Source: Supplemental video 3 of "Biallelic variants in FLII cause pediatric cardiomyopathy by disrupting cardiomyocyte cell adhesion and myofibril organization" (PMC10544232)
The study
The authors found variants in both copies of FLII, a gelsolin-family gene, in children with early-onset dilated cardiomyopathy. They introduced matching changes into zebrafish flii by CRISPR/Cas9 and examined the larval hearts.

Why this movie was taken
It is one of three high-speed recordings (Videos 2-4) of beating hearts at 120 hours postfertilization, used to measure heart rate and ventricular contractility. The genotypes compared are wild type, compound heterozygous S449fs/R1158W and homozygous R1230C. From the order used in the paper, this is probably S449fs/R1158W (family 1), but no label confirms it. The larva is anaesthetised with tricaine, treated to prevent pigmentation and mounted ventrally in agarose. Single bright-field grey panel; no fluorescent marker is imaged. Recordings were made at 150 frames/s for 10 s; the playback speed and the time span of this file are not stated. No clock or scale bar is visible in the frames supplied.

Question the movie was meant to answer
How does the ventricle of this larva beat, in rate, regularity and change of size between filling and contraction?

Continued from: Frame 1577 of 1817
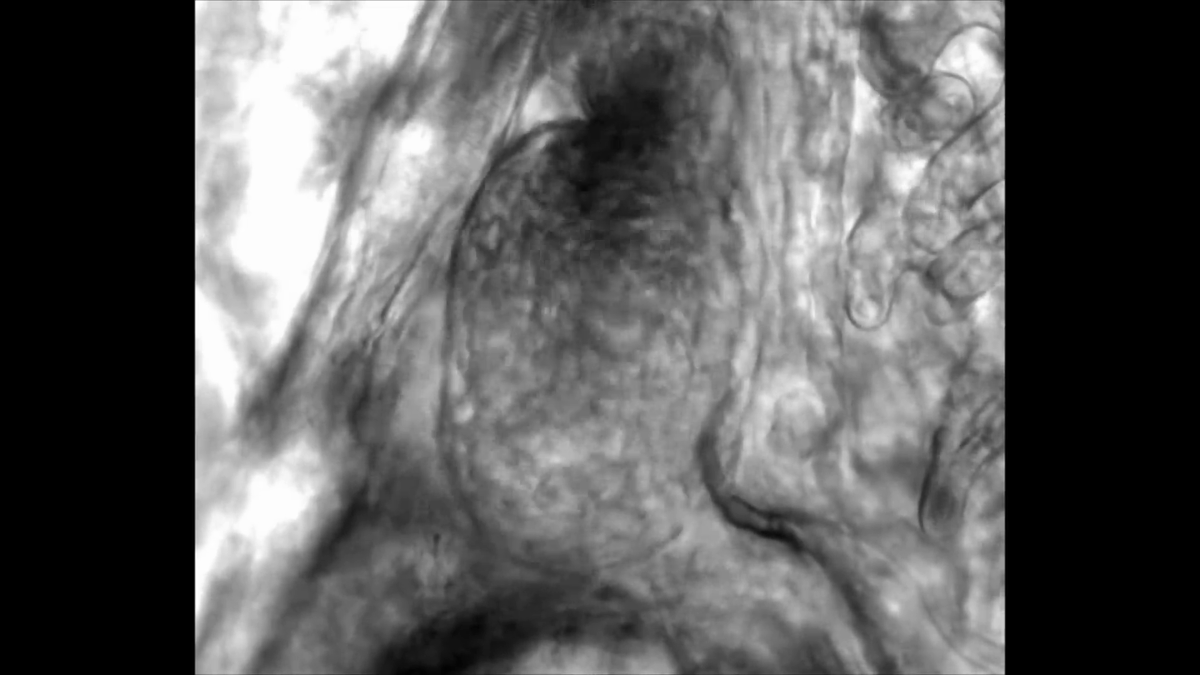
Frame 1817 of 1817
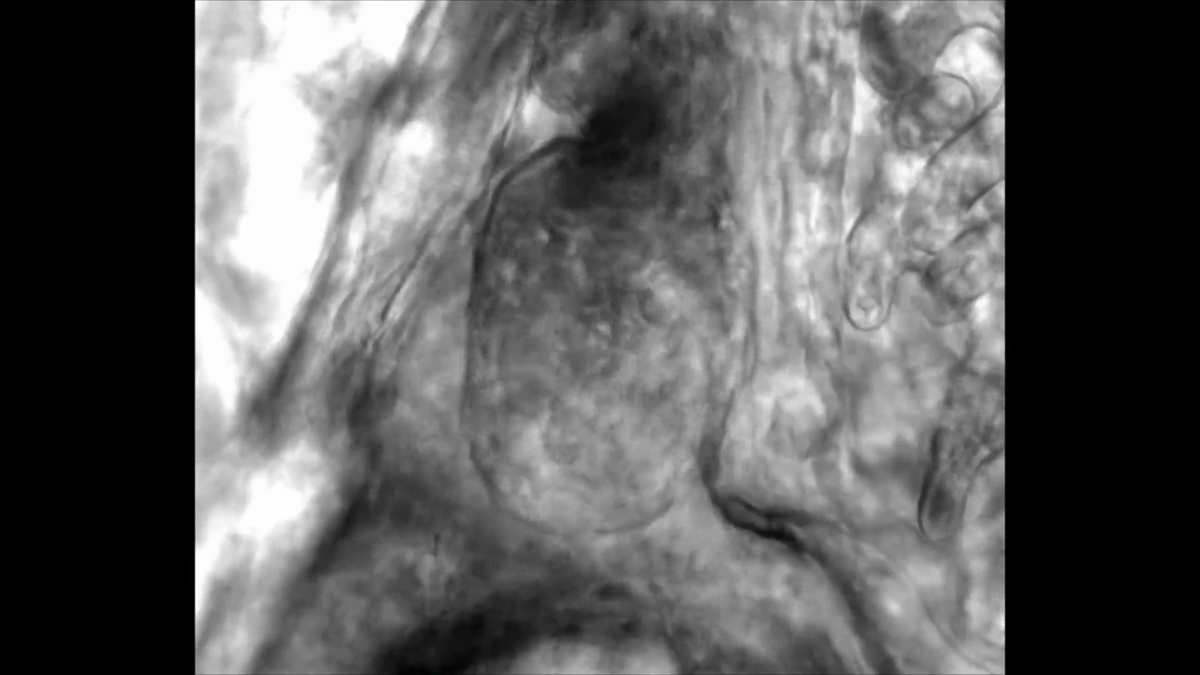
The ventricle ends the recording near its smallest, late in contraction or at the start of relaxation, about five and a half beats after the previous filled state. The last cycle is as long as the others, between 42 and 43 frames, and returns to the same contracted outline as the earlier beats, so the rhythm and the end-systolic size both repeat to the end.

The outflow end has passed its limit and is easing headward, while the tail end is still drawing in and the tail half of the free wall keeps creeping inward. Shortening is about one-seventh along each visible axis, with roughly a quarter of the outline's area lost, so emptying is modest but not negligible. Delayed activation or relaxation of the tail half, or tethering, could explain the lag, which the companion hearts share.

The rounded tissue beside the outflow is still full, consistent with an elastic bulbus storing ejected blood. The movie thus shows a steady ventricle whose shortening is limited but close to that of the probable wild-type companion, so single recordings give no ground for attributing it to Flii.

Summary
This 5-day zebrafish heart is a valved two-chamber pump. The probable ventricle beats nearly 43 times in 1817 frames, once every 42.7 frames, with every interval between about 42 and 43 frames and no early, late or dropped beat.

The chamber is full at frame 1. The outflow end then pulls tailward and the head half of the free side wall moves inward, over about ten frames, as expected when calcium lets cardiomyocyte sarcomeres shorten. The outflow end turns around near frame 20, while the tail end keeps drawing in until about frame 29. The chamber stays small for some two-fifths of the cycle, then widens in a late surge of about seven frames and is full again by frame 45. Atrial contraction probably drives that surge, but the atrium cannot be separated.

The filled outline recurs through frames 345 and 1281, and the contracted outline repeats to frame 1817, so the ventricle neither tires nor dilates progressively. A rounded structure beside the outflow bulges with each contraction, probably as the bulbus fills.

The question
The movie answers this largely. Rhythm is clear: the beats are regular throughout. Rate can be estimated: the file seems to hold one extra frame for every five recorded, giving about 1514 true frames, the length of the companion recordings. At the stated 150 frames/s that means about 250 beats/min, against about 240 and 230 in the two companion larvae.

From full to smallest, the outline shortens by about 14% in length and in width and loses roughly a quarter of its area. The tail border is faint when full and depth is unseen. Outlined the same way, the companion heart that is probably wild type loses about 28% of its area and the third about 22%. Another study reports about 25% diameter shortening at 5 days (PMC8771564), but tricaine alone lowers wall velocities by about 30% (PMC2291041). One larva of each kind, seen from different angles and with unconfirmed genotypes, cannot show weakness, and nothing here ties the amplitude to Flii.

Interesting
1. The ventricle's two ends peak out of step, the tail about ten frames, nearly a quarter of a cycle, behind the outflow end. While both ends move headward the length hardly changes, so some motion is displacement without ejection. The lag is certain, its cause is not; both companion hearts show the same order, so it is probably normal mechanics or conduction and not a defect of this larva. Calcium or voltage imaging with light-sheet wall tracking would show whether activation, relaxation or tethering sets it.

2. The fastest refilling comes in a late surge, although the two ends begin to ease back earlier. The ventricle probably relies on atrial contraction, as adult zebrafish do (PMC5278526), and the companion hearts surge too. The timing is well supported, the mechanism is a guess. Labelled atrial myocardium and red cells would show when inflow starts; optogenetically silencing the atrium would test dependence.

3. Crosswise bands in the head half sharpen whenever the filled chamber comes to rest and fade when it is caught still filling, as at 937 and 1577. At the same phase of different beats their pattern does not repeat, whereas the spots along the free wall do. The bands are therefore probably packed red cells, and the mottling next to the free wall probably wall or trabecular muscle. Confidence is fairly high. Labelled red cells and myocardium, or a bloodless larva, would confirm it.

